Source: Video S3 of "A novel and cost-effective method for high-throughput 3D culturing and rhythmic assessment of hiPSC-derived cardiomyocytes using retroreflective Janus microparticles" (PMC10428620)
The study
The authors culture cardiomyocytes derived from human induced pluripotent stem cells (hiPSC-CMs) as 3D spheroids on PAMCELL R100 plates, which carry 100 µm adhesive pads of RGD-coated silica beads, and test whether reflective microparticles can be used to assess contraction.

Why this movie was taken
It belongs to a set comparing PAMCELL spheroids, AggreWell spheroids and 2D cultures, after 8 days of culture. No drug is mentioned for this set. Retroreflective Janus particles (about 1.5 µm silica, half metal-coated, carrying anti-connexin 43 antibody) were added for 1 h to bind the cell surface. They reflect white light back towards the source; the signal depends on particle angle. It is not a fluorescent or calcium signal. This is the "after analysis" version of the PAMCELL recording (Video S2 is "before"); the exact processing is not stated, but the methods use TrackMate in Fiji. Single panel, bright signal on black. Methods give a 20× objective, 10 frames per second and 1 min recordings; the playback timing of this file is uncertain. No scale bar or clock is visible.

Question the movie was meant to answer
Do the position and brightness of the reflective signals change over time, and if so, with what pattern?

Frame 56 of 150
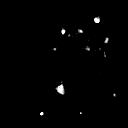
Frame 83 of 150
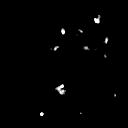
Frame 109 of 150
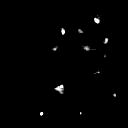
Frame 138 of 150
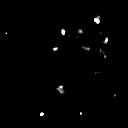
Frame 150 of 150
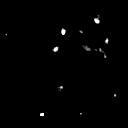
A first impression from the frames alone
The cluster's signal changes from a plateau to a sawtooth while the rhythm holds. Seen in the kymograph: until about frame 75 the cluster stays bright for most of each cycle. Later it is brightest just after the beat and decays within the cycle, its lower part going first and its upper spot lasting longest. The beat interval hardly changes. Inference: a slow shift of the resting angle may have moved these caps to the edge of their reflecting range, so an unchanged between-beat tilt now extinguishes them. Particle turning, uptake or loss is also possible, but full loss fits poorly with partial refilling at each beat. The order of loss within the cluster suggests neighbouring particles had different starting angles.

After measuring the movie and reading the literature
One particle cluster's flash shape slowly changes
On a steadily beating ball of heart cells, one bright patch of the six pulsing patches measured gradually peaks earlier and fades more between beats while the rhythm holds; the black-and-white version exaggerates this, but it is also in the unprocessed video, and its cause was not tested.

The cause could not be tested: nobody tilted the light, particle angle is not measured, and there is one recording of one spheroid. What is seen is a single event: one of six pulsing patches changes its flash shape over 15 beats.

Reflective half-coated beads on a beating heart-cell spheroid flash as contraction tilts them. In the processed movie S3 one large patch goes from staying lit through each cycle to flashing after the beat and fading. S3 is a steep contrast window on unprocessed S2 (lookup r=0.98). It clips bright early cycles into false plateaus and turns dim phases black. In S2 the early cycles are already domed and decline before the next beat. The claimed order of loss, lower part first, mostly follows static brightness (rho 0.90), not raw decay time (p=0.13).

The change is nevertheless in S2, in unsaturated channels. The bright phase moves earlier (rho -0.84) and the fall within the cycle grows from about 2.5 to 6 grey levels, for all twelve mask and clock choices. Dimming of a constant waveform through the S3 window predicts a late fall of 9; 23 is observed. The period stays near 9.3 frames. Level just after the beat is unchanged over the whole patch (p=0.54), while the rested level drops (p=0.0006), although the lower half falls at both times.

The other five pulsing sites brighten without a significant phase change, so lamp decay is unlikely. One of them region-wise (topMR is the neighbour tested separately) showed a smaller similar fall on one measure. In other recordings, 0 of 5 AggreWell sites and 1 of 9 2D sites met the criterion; the 2D site is faint and close to chance. An earlier scan with poor beat times missed the fall in this patch.

A slow shift of resting angle fits best, at about 45%. Loss of some beads, supported by the lower half, and a local change in relaxation remain open.

The paper plots displacement and period, calls the signal stable and notes its angle dependence. Its supplementary pictures could not be opened. Orientation-dependent blinking and slow turning of membrane probes are known. What remains is a caution from one patch: flash shape and thresholded brightness can drift while rhythm holds, so they need a check against unprocessed video before being read as contraction.

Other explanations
1. Loss, uptake or rearrangement of part of the aggregate: 25%. For: lower half dims at nearly all phases. Against: loss of a constant-shape component does not produce the earlier peak; loss of a subset with its own late phase is not excluded.
2. Local change in contraction or relaxation time course: 20%. For: topMR changes the same way on the fall measure (p=0.004) though not on centre of mass (p=0.165); 'right' is borderline (p=0.053; p=0.017 on a linear clock). Against: spots at (113,41), (31,62), (112,79), (48,54) keep their phase.
3. Display artefact alone: 5%. It explains flat early tops, black late gaps and most of the spatial order, not the change in unsaturated S2.
4. Local focus or height: 5%. Global texture drift is only about 0.1-0.3 px and most other spots stay as sharp, but local height is untested. Contraction-versus-relaxed sideways shift of texture grew 0.02 to 0.28 px, so a slight posture change is possible.
Bleaching: not expected for reflected light (established knowledge).

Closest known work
Nearest: PMC10428620 (source, opened): same recording and angle-dependent blinking; does not report, in text or opened figures, a change of flash shape over beats.
PMC6427369 (opened, passages): half-gold beads blink as they rotate by Brownian motion; no cells or beats.
PMC5638882 (opened, passages): nanorods on cell membrane show slow directed orientation change during endocytosis; different probe, no contraction.
PMC9299844 (opened, passages): regional multiphasic contraction in hiPSC-CM monolayers on rigid plastic; no particles; bears on rival 2.
PMC6517456 (opened; no match for angle, orientation, blink).
Left as new: only that, at one site, flash shape drifted within 15 beats while rhythm held.

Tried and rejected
Saturation-only: rejected. Beat-alignment error: the first fold showed apparent shifts at other sites; timing beats on independent spots removed them at control sites and left the cluster change. On the linear clock 'spot' still gave p=0.026 for its normalised fall. Two control scans were replaced: a check (wrong beat times) and the scan in a check (clock period 9.14, too short, in S2); a check uses measured beats and finds one weak 2D site that the earlier scan missed. Processed S5 and S7 not used: processed and raw trends disagree in S5. Searches gave no paper describing this.

